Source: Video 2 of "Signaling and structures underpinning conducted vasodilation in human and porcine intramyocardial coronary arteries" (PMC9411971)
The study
The authors isolate small intramyocardial coronary arteries from human and pig heart biopsies, mount them on glass pipettes under pressure, and examine their responses to bradykinin and adenosine, and the cell contacts in their walls.

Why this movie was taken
It is an example of local drug delivery to a human artery, from a right atrial appendage biopsy taken during cardiac surgery. The artery is held at 80 mmHg with one end closed to flow and has developed its own spontaneous (myogenic) tone. A short bolus of bradykinin is ejected from a micropipette at one end while the bath is superfused. Carboxyfluorescein in the pipette marks where the drug goes. Top: transmitted light with fluorescence (green) overlaid. Bottom: the fluorescence alone (grey), showing elastin autofluorescence along the artery plus the delivered bolus. Confocal microscope, 10x objective; the methods give 1 frame per second and a field longer than 1,200 µm, but this file has no printed clock or scale bar, so its playback timing and exact scale are unsure.

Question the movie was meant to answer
Does the artery's diameter change after bradykinin is applied at one end, and if so, where along its length and when?

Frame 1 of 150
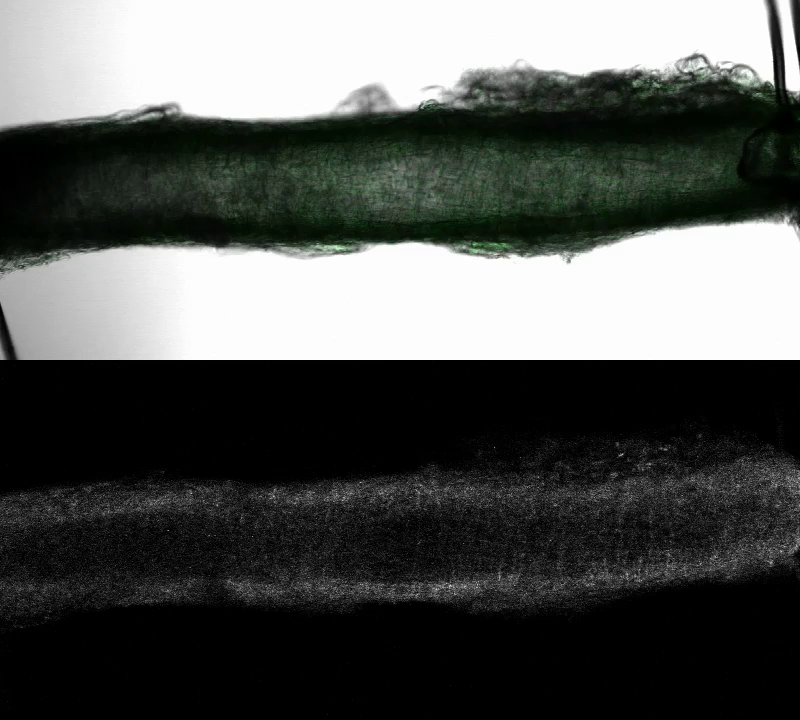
This human atrial artery is a tube under 80 mmHg whose smooth muscle pulls against that pressure. Most of that muscle wraps around the circumference, and in arteries of this type an inner layer of muscle also runs lengthwise, between the endothelium and the circular layer (PMC9239576). Stretch of the wall depolarises the muscle and lets in calcium, so the cells hold a partial contraction, the myogenic tone, which leaves room to dilate. Endothelium lines the lumen. In other arteries, bradykinin acts on endothelial B2 receptors, raising calcium and triggering nitric oxide release and hyperpolarisation; gap junctions between endothelial cells, and between endothelium and muscle, can carry the hyperpolarisation for millimetres along the vessel (PMC8861442). Giving bradykinin at one end asks whether relaxation stays where the drug lands or spreads beyond it.

The artery is now at rest before the drug: the bath around it is dark in the fluorescence channel, so no carboxyfluorescein bolus has arrived, and the faint signal follows the wall, as expected of elastin autofluorescence. The thick walls flank a paler, open lumen of fairly even width, with no local constriction. Fine striations cross the wall and fainter ones run along it, probably reflecting circular and lengthwise muscle or elastic fibres. Loose adventitial tissue clings to the outside. One frame cannot show tone, which the background supplies; this width is the baseline for judging any later dilation.

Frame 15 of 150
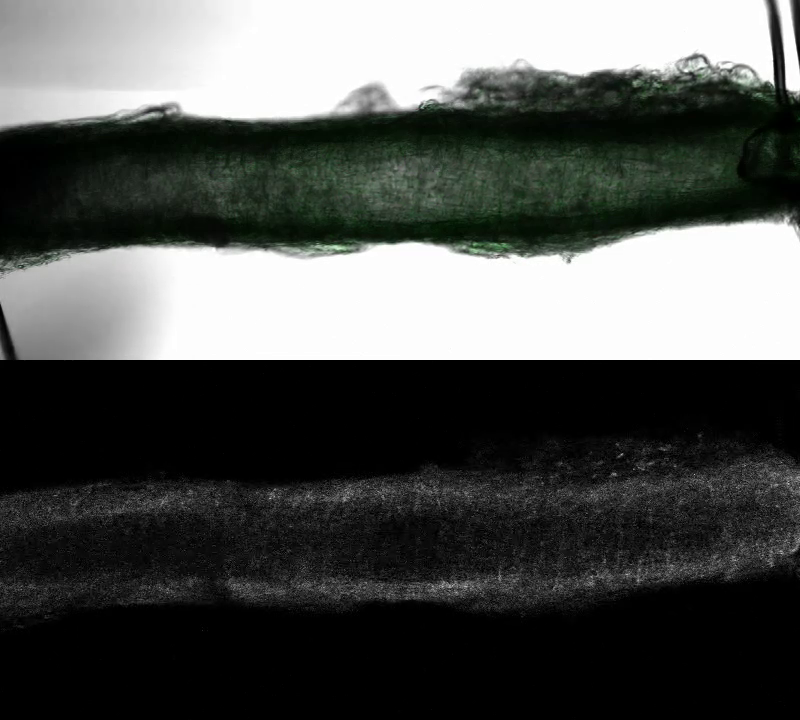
The artery holds its diameter: the outer wall edges and the paler lumen stay where they were at every point along its length, with no local constriction and no rhythmic vasomotion. The smooth muscle's inward pull therefore appears to be balancing the 80 mmHg load, probably through steady calcium entry and a constant level of myosin activation. A flat baseline matters here, because spontaneous widening could otherwise be mistaken for a response to bradykinin.

No drug has visibly arrived, since the bath shows no carboxyfluorescein and the fluorescence still follows only the wall's elastin. The blurred shadow that deepens beside the end away from the visible mounting-pipette tip, late in this interval, blocks transmitted light without fluorescing, so it is not the bolus; it is probably out-of-focus equipment, perhaps the delivery micropipette being positioned. The neighbouring wall has not moved in response, so the endothelium and muscle there show no sign yet of being stimulated.

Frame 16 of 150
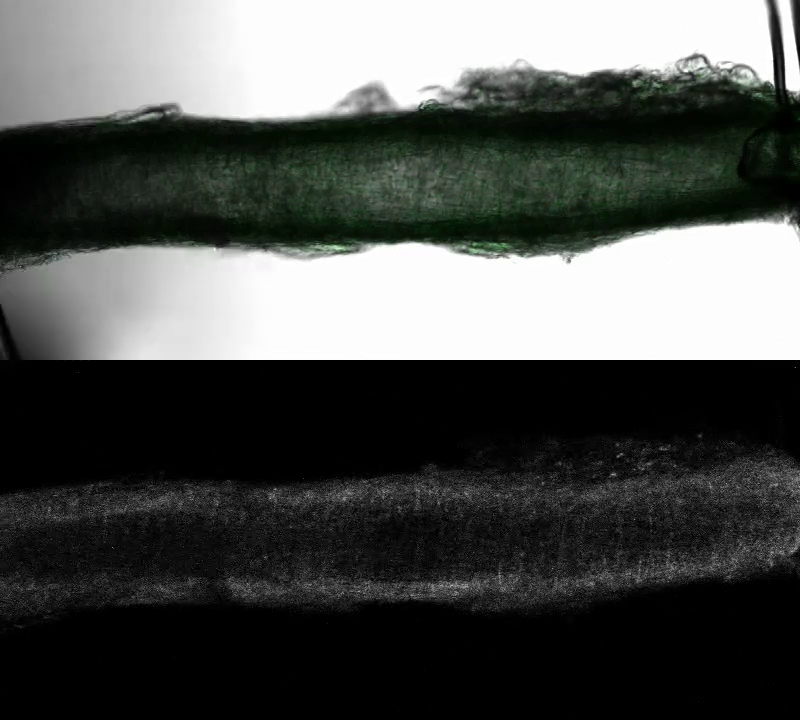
The artery has not visibly responded: its outer edges, its paler lumen and the tags of adventitia along it keep their positions, so the muscle still holds the same tone against pressure. What changes is the out-of-focus shadow, which now shades the bath on both sides of the artery's end, away from the visible mounting tip. It carries no fluorescence, so the earlier reading still fits: equipment is moving above or below the focal plane, probably the delivery micropipette, though the frames cannot identify it.

The bath remains dark in the fluorescence channel and the wall's elastin signal is unchanged, so there is no sign that bradykinin has reached the tissue. The shaded end also shows no local constriction or widening, so any mechanical disturbance from this movement has not visibly altered tone. The artery is still at its pre-drug baseline.

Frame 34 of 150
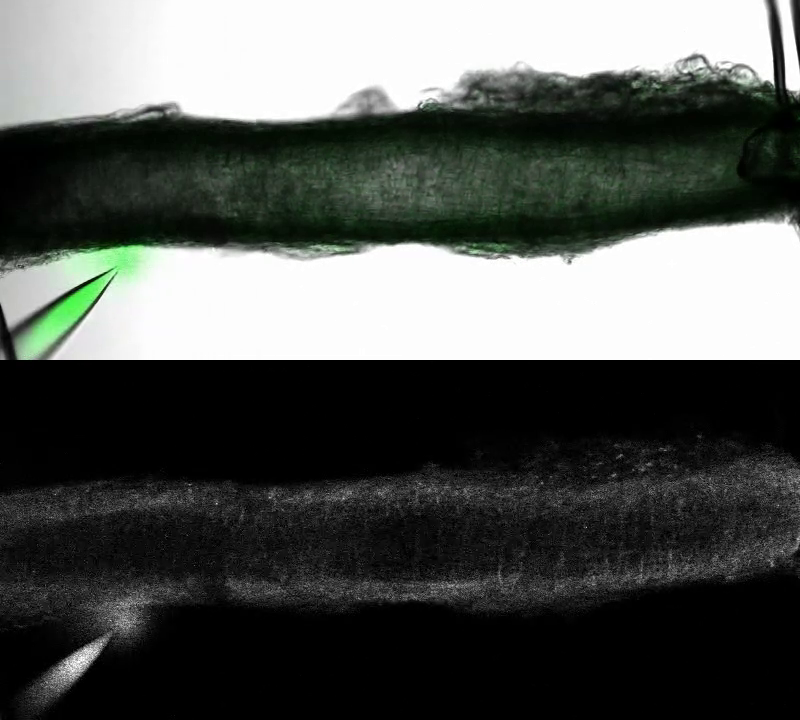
The artery meets bradykinin for the first time and, within about eight frames, its muscle begins to respond. Carboxyfluorescein fills a micropipette now in focus beside the artery, confirming the earlier guess about the shadow. The cloud at its tip appears at frames 24 to 25, shrinks, swells again around frame 31 and is flattened against the outer wall by the current frame. That could be a small leak followed by the bolus, or separate ejections.

Exposure is confined to a short stretch of one side, and the dye leans toward the nearer end, probably carried by the superfusion; none is visible along the rest of the artery. The first sign of relaxation is subtle. From frames 32 to 33 the wall tissue slides and twists slightly along the vessel, with the distant part creeping toward the mounted tip, and by frame 34 both sides of the segment beside the pipette have edged apart by about 1%. The middle is displaced a little toward the pipette side but is not yet wider. In similar human atrial arteries lengthening often precedes radial dilation, as the inner lengthwise muscle lets go (PMC9239576); that may be happening here. The delay is probably the time bradykinin needs to cross adventitia and muscle to the endothelial B2 receptors, plus signalling and relaxation.

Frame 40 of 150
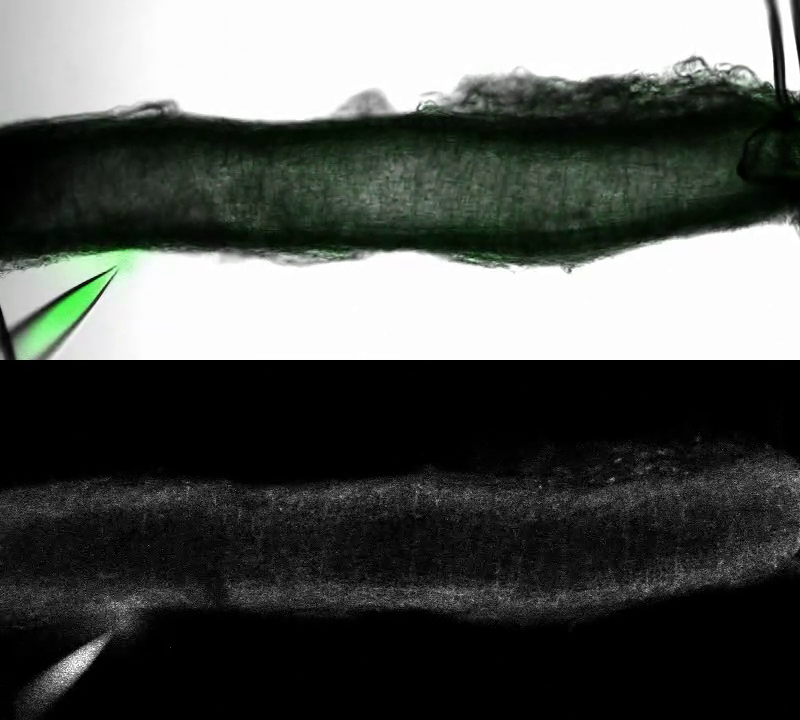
The artery is now clearly dilating, and the relaxation is not confined to the wall touched by bradykinin. Beside the pipette both walls move outward about equally, including the wall the dye never reaches. In the middle of the artery, which was no wider at frame 34, widening starts around frame 35, one or two frames after the treated segment. By the current frame the outer diameter has grown by about 6% beside the pipette and about 4% in the middle.

Toward the mounted end, the wall on the pipette side moves furthest and carries a small adventitial tag with it, but the opposite wall follows in the same direction by about a third as much. Part of that large movement is therefore the vessel bowing as it dilates, while the tissue there also slides toward the mounted tip. The carboxyfluorescein cloud shrinks almost to the tip, then returns faintly, and never visibly reaches the distant wall. Near-simultaneous widening fits a fast signal within the wall, probably hyperpolarisation passing through gap junctions and closing calcium channels in the muscle, better than drug carried there. Bradykinin below the dye's detection limit is not excluded, and because one moving segment can pull on the next, so short a lag is only weak evidence of order.

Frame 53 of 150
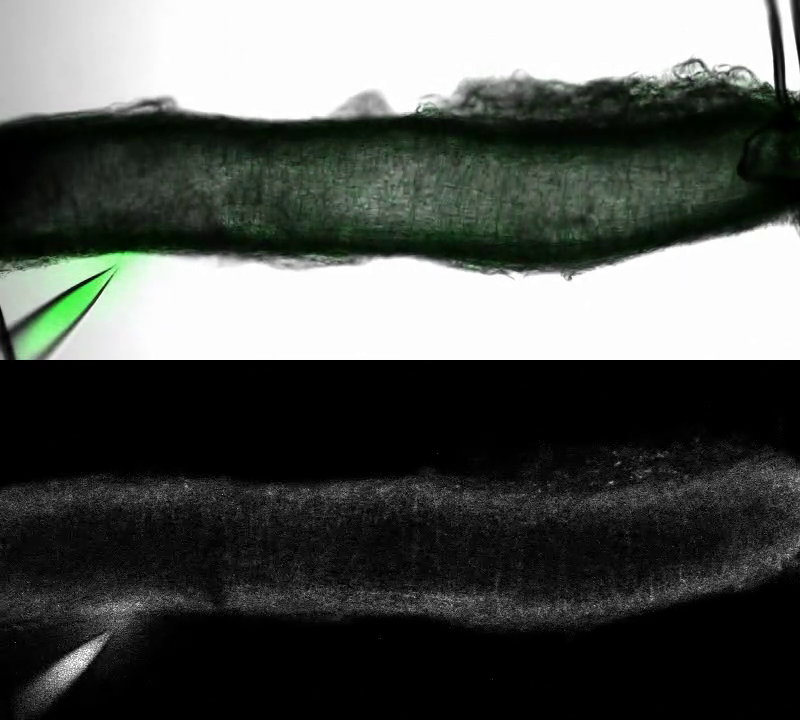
The artery goes on dilating, and its smooth muscle is giving up tone far beyond the stretch bathed in bradykinin. Beside the pipette both walls keep moving apart, and in the middle the paler lumen opens with the outer walls. Toward the mounted end the wall on the pipette side bulges further outward with its adventitial tag, and the opposite wall follows it by a bit under half as much, so the vessel there is both widening and bowing. The separation of the walls, which a sideways shift alone cannot explain, is what shows true dilation.

The widening is fastest in the first frames and then slows: by now the outer diameter has gained about 11% beside the pipette and 7% in the middle. That slowing is expected if the passive wall, including its elastin and collagen, takes up more of the pressure load as the muscle relaxes. The carboxyfluorescein cloud swells briefly around frame 45 and strongly from about frame 49 to 52, and spreads along the nearby adventitia, so exposure is renewed but still local. Conducted hyperpolarisation therefore remains the likely explanation, though undetectably dilute bradykinin is not excluded. Renewed delivery also means the sustained relaxation need not reflect a single brief dose.

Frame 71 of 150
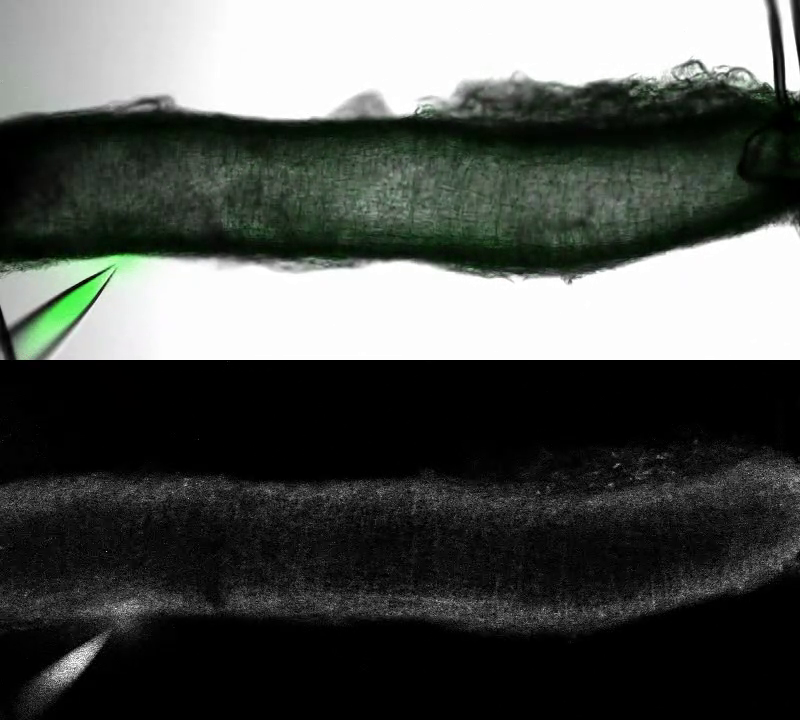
The artery is still relaxing, but the dilation is slowing toward a plateau. Beside the pipette both walls edge a little farther apart, bringing the gain in outer diameter to about 14%, and the middle reaches about 9%. Toward the mounted end, the wall on the pipette side and its adventitial tag creep outward far less than during the early response, and the opposite wall drifts the same way by about half as much, so the gentle bowing continues with the widening. The muscle has probably given up much of the tone it will lose here, leaving elastin and collagen to carry more of the 80 mmHg, but without a passive maximum diameter the remaining tone cannot be judged.

No segment visibly reconstricts, so the relaxed state is being held along the vessel. The carboxyfluorescein cloud shrinks, swells again around frames 60 to 62 and fades, with a smaller pulse near frame 69, always beside the tip. This intermittent supply may keep endothelial signalling going locally. The renewed exposure brings no distinct second step of dilation, as expected if the response is already near its limit.

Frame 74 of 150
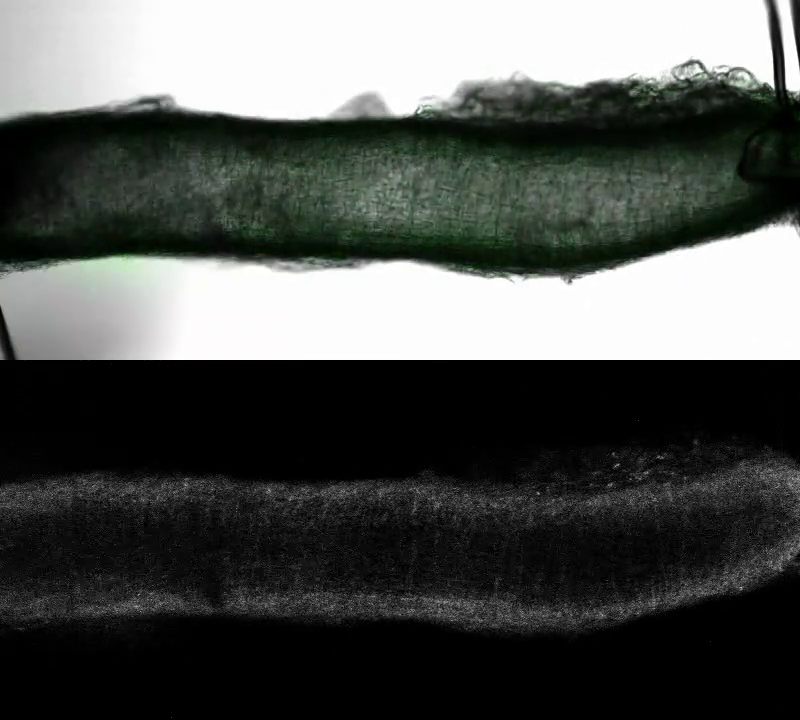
The artery stays dilated as its local bradykinin supply is being taken away. The delivery micropipette drops out of focus and its outline dissolves into a shadow, so it is probably being lifted or withdrawn. A small carboxyfluorescein cloud remains against the adventitia just after the tip leaves focus, perhaps from a last release, then fades to a faint trace beside the wall as superfusion and diffusion dilute it.

Both outer walls, the lumen and the adventitial tag in the distant segment hold their positions throughout, so the muscle has not begun to regain tone, and moving the pipette has not visibly disturbed the vessel. That is expected over so few frames: bradykinin already in the wall can keep acting on endothelial receptors until it washes out or peptidases such as ACE degrade it, and dye loss reports only the bath, not the peptide in the tissue. From here, the artery can show whether relaxation outlasts local delivery.

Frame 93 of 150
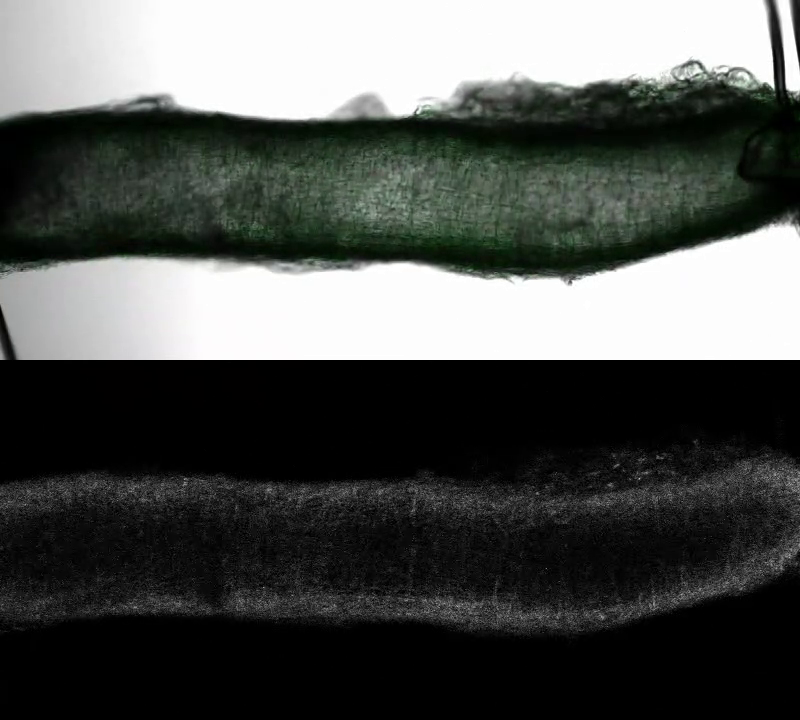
The artery stays dilated after visible delivery has ended, and even widens a little more. The faint carboxyfluorescein trace beside the adventitia is almost gone by frame 77 and undetectable by about frame 80, and the pipette's shadow clears. Yet the outer walls keep creeping apart, by about 1% of the diameter at the treated end and less than half that in the middle, and the adventitial tag near the mounted end drifts slightly outward. The muscle has therefore not regained tone anywhere; the last of the relaxation is still completing after the visible bolus has gone.

The nearly steady diameter probably reflects a balance: pressure holds the wall open against elastin and collagen while the muscle remains inhibited. Slow stretching of those fibres could also produce some of the creep. Bradykinin retained in the wall could keep endothelial B2 receptors active, and nitric oxide signalling through cGMP in muscle can outlast its trigger; the movie cannot separate these. Holding the distant segment open would require the inhibitory signal to keep spreading, or its local effects to decay slowly. Tone may simply need longer to rebuild than these frames cover.

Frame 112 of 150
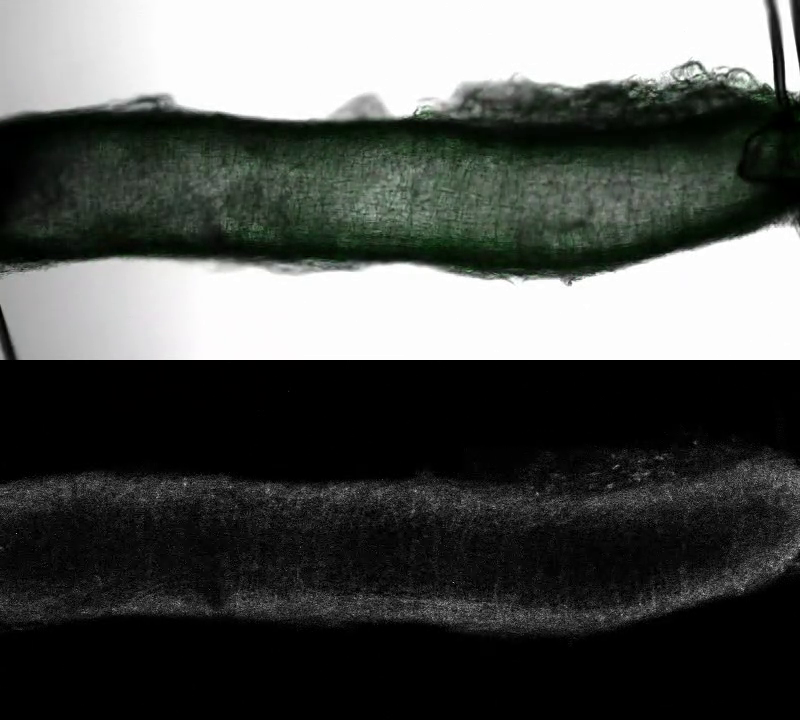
The artery stays dilated, and its muscle shows no sign of rebuilding tone. If anything, the outer walls are still creeping apart, by about half a percent or less of the diameter at the treated end and less in the middle, so the response is settling onto its plateau rather than turning back. The bath stays free of visible carboxyfluorescein, so about 30 frames have now passed without detectable supply, and the relaxation does not need continuing delivery from the pipette.

No segment narrows ahead of another. If the distant muscle relied only on a brief electrical signal, it should regain tone soon after that signal stopped. Its maintained width therefore suggests that bradykinin retained in the treated wall still drives signalling, or that the muscle's contractile machinery recovers slowly, perhaps because calcium and myosin phosphorylation remain low. Without recovery, some spontaneous loss of tone cannot be excluded, although the flat baseline and the onset soon after the bolus argue against it as the main cause.

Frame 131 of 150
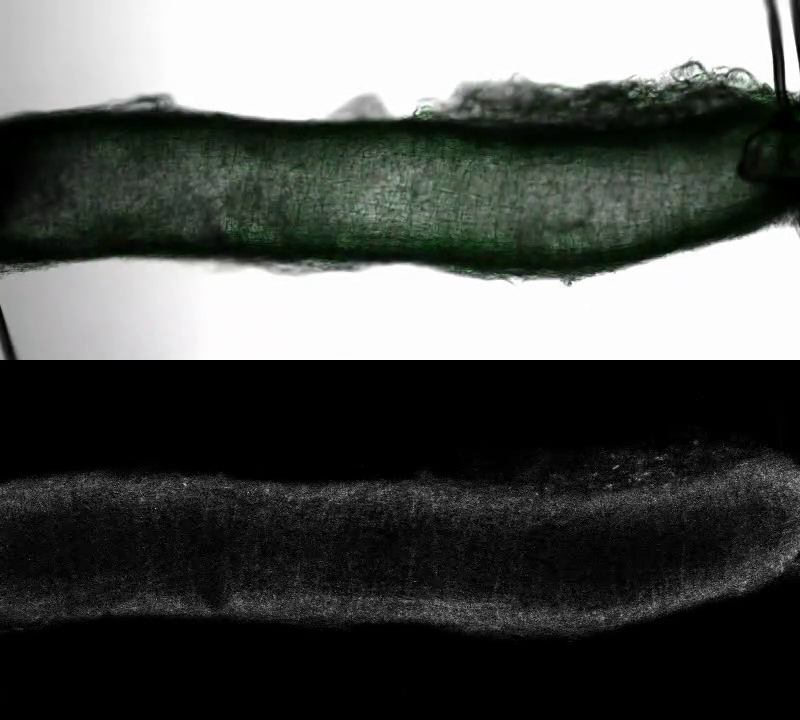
The artery remains dilated along the whole visible length, with no sign of tone returning. The outer walls, the lumen and the adventitial tag hold their positions at the treated end, in the middle and toward the mounted tip, and no vasomotion appears. The bath still shows no carboxyfluorescein, so relaxation has now persisted for about 50 frames after the dye became undetectable.

One further explanation can be set aside. In a perfused artery, dilation raises flow, and the added shear can keep the endothelium releasing nitric oxide. This vessel has one end closed, so luminal shear is unlikely to sustain the relaxation. That leaves bradykinin retained in the wall, lingering nitric oxide and cGMP signalling, or slow restoration of muscle calcium and myosin phosphorylation; an unchanging diameter cannot choose among them. In other pressurised arteries tone can take minutes to rebuild, so this plateau does not show that the dilation is permanent.

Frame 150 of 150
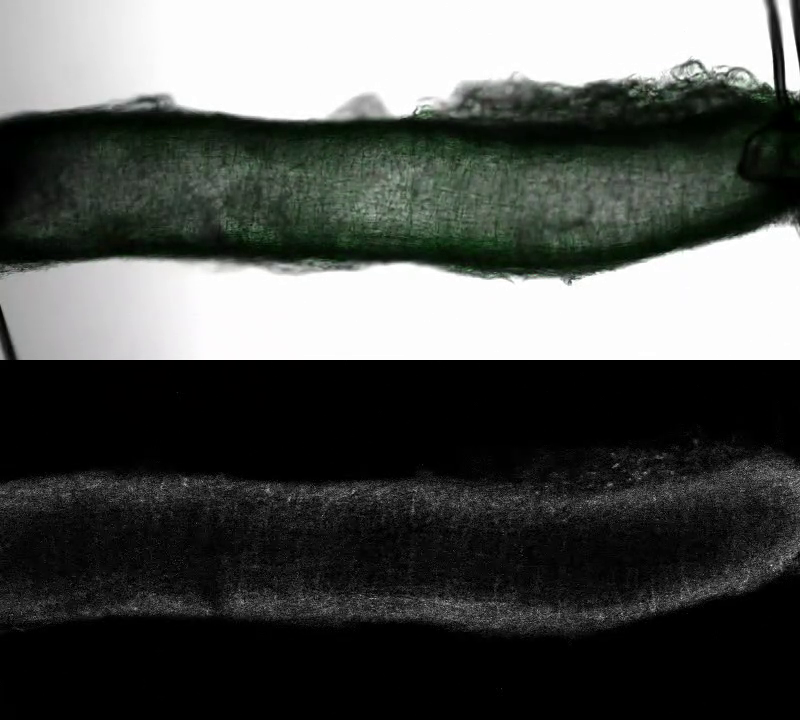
The artery ends the movie still dilated, with no visible return of tone: the distance between its outer walls and the width of its lumen hold along the whole length, and no carboxyfluorescein reappears. In the last frames both walls toward the middle and mounted end shift very slightly together, without narrowing, so this is a small sideways movement and not constriction. The relaxed muscle has now stayed that way for about 70 frames after the dye became undetectable, so whatever inhibits it decays more slowly than this recording can follow.

The movie's answer is therefore that the diameter does increase. Widening begins beside the pipette at about frames 33 to 34, roughly nine frames after the first dye, appears in the middle by frame 35, and persists. It ends at about 17% beside the pipette and 10% in the middle. Spread of hyperpolarisation through gap junctions remains the likeliest link between the treated and distant segments, but the movie shows neither membrane potential nor calcium. Blocking those junctions, or removing the endothelium between the segments, would test that route; a final calcium-free passive diameter would show how much tone was lost.

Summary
Smooth muscle in this pressurised artery holds a partial contraction against 80 mmHg. Known endothelial B2 receptor signalling to muscle, through nitric oxide and hyperpolarisation, can release it. The diameter was flat until about frame 32. Carboxyfluorescein appeared beside one end at frame 24, then came and went, swelling again around frames 31 to 34, 49 to 52 and 60 to 62. The wall began to slide and twist slightly at frames 32 to 33, the segment beside the pipette began to widen at 33 to 34, and the middle followed at 35. About a third of the final dilation was reached by frame 40, roughly two thirds by frame 53 and 80 to 90% by frame 71. The pipette left at frames 72 to 74 and dye was undetectable by about frame 80. The walls still crept apart by a percent or two, most at the treated end, before a plateau that held to frame 150. At 1 frame per second, these numbers would be roughly seconds, but the timing is unsure.

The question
Yes, the diameter increases. The outer diameter grows by about 17% beside the pipette and about 10% in the middle; toward the mounted end it is roughly 10 to 15%, less certain because loose adventitia hides one edge and the vessel bows. The rise starts about nine frames after the first dye. Widening appears first beside the pipette and one or two frames later in the middle, close to the limit of what can be resolved, and one moving segment can pull on the next. Visible dye stays beside the treated end, and such near-simultaneous widening fits a fast signal within the wall, probably hyperpolarisation through gap junctions, which in other vessels travels millimetres (PMC8861442). The movie cannot exclude very dilute bradykinin and has no dye-only control. In the study's pig artery movie, dye released away from the wall changed no diameter, and dilation along the whole visible length began only about ten frames after dye reached the wall, which supports a response to contact.

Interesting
1. The artery lengthens and bows as it dilates. Tissue near the mounted tip slides toward it while the middle slides the other way, a stretch of roughly 5% between them, and the first of this motion precedes widening in the middle. The vessel curves toward the pipette side, so the wall opposite moves inward there. Human atrial arteries have an inner lengthwise muscle layer, and lengthening often precedes their radial dilation (PMC9239576). The bowing is certain; relaxation of that layer is a good guess. Marking wall cells and measuring axial force would test it.

2. The visible lumen opens proportionally more than the outer diameter, by about a third in the middle and nearly a half beside the pipette. A nearly incompressible wall should thin as it widens. The proportion is fairly sure, but actual thinning of the dark wall bands is not, because it depends on focus, refraction and where the inner edge is drawn. Optical cross-sections with a lumen dye would test it.

3. Relaxation persists for about 70 frames after dye disappears, without visible recovery. Retained bradykinin or slow recovery of muscle contraction could explain it. Persistence is clear, its cause is not. Adding a B2 antagonist during the plateau, recording longer, and imaging muscle calcium would help separate them; a dye-only bolus would check for nonspecific loss of tone.

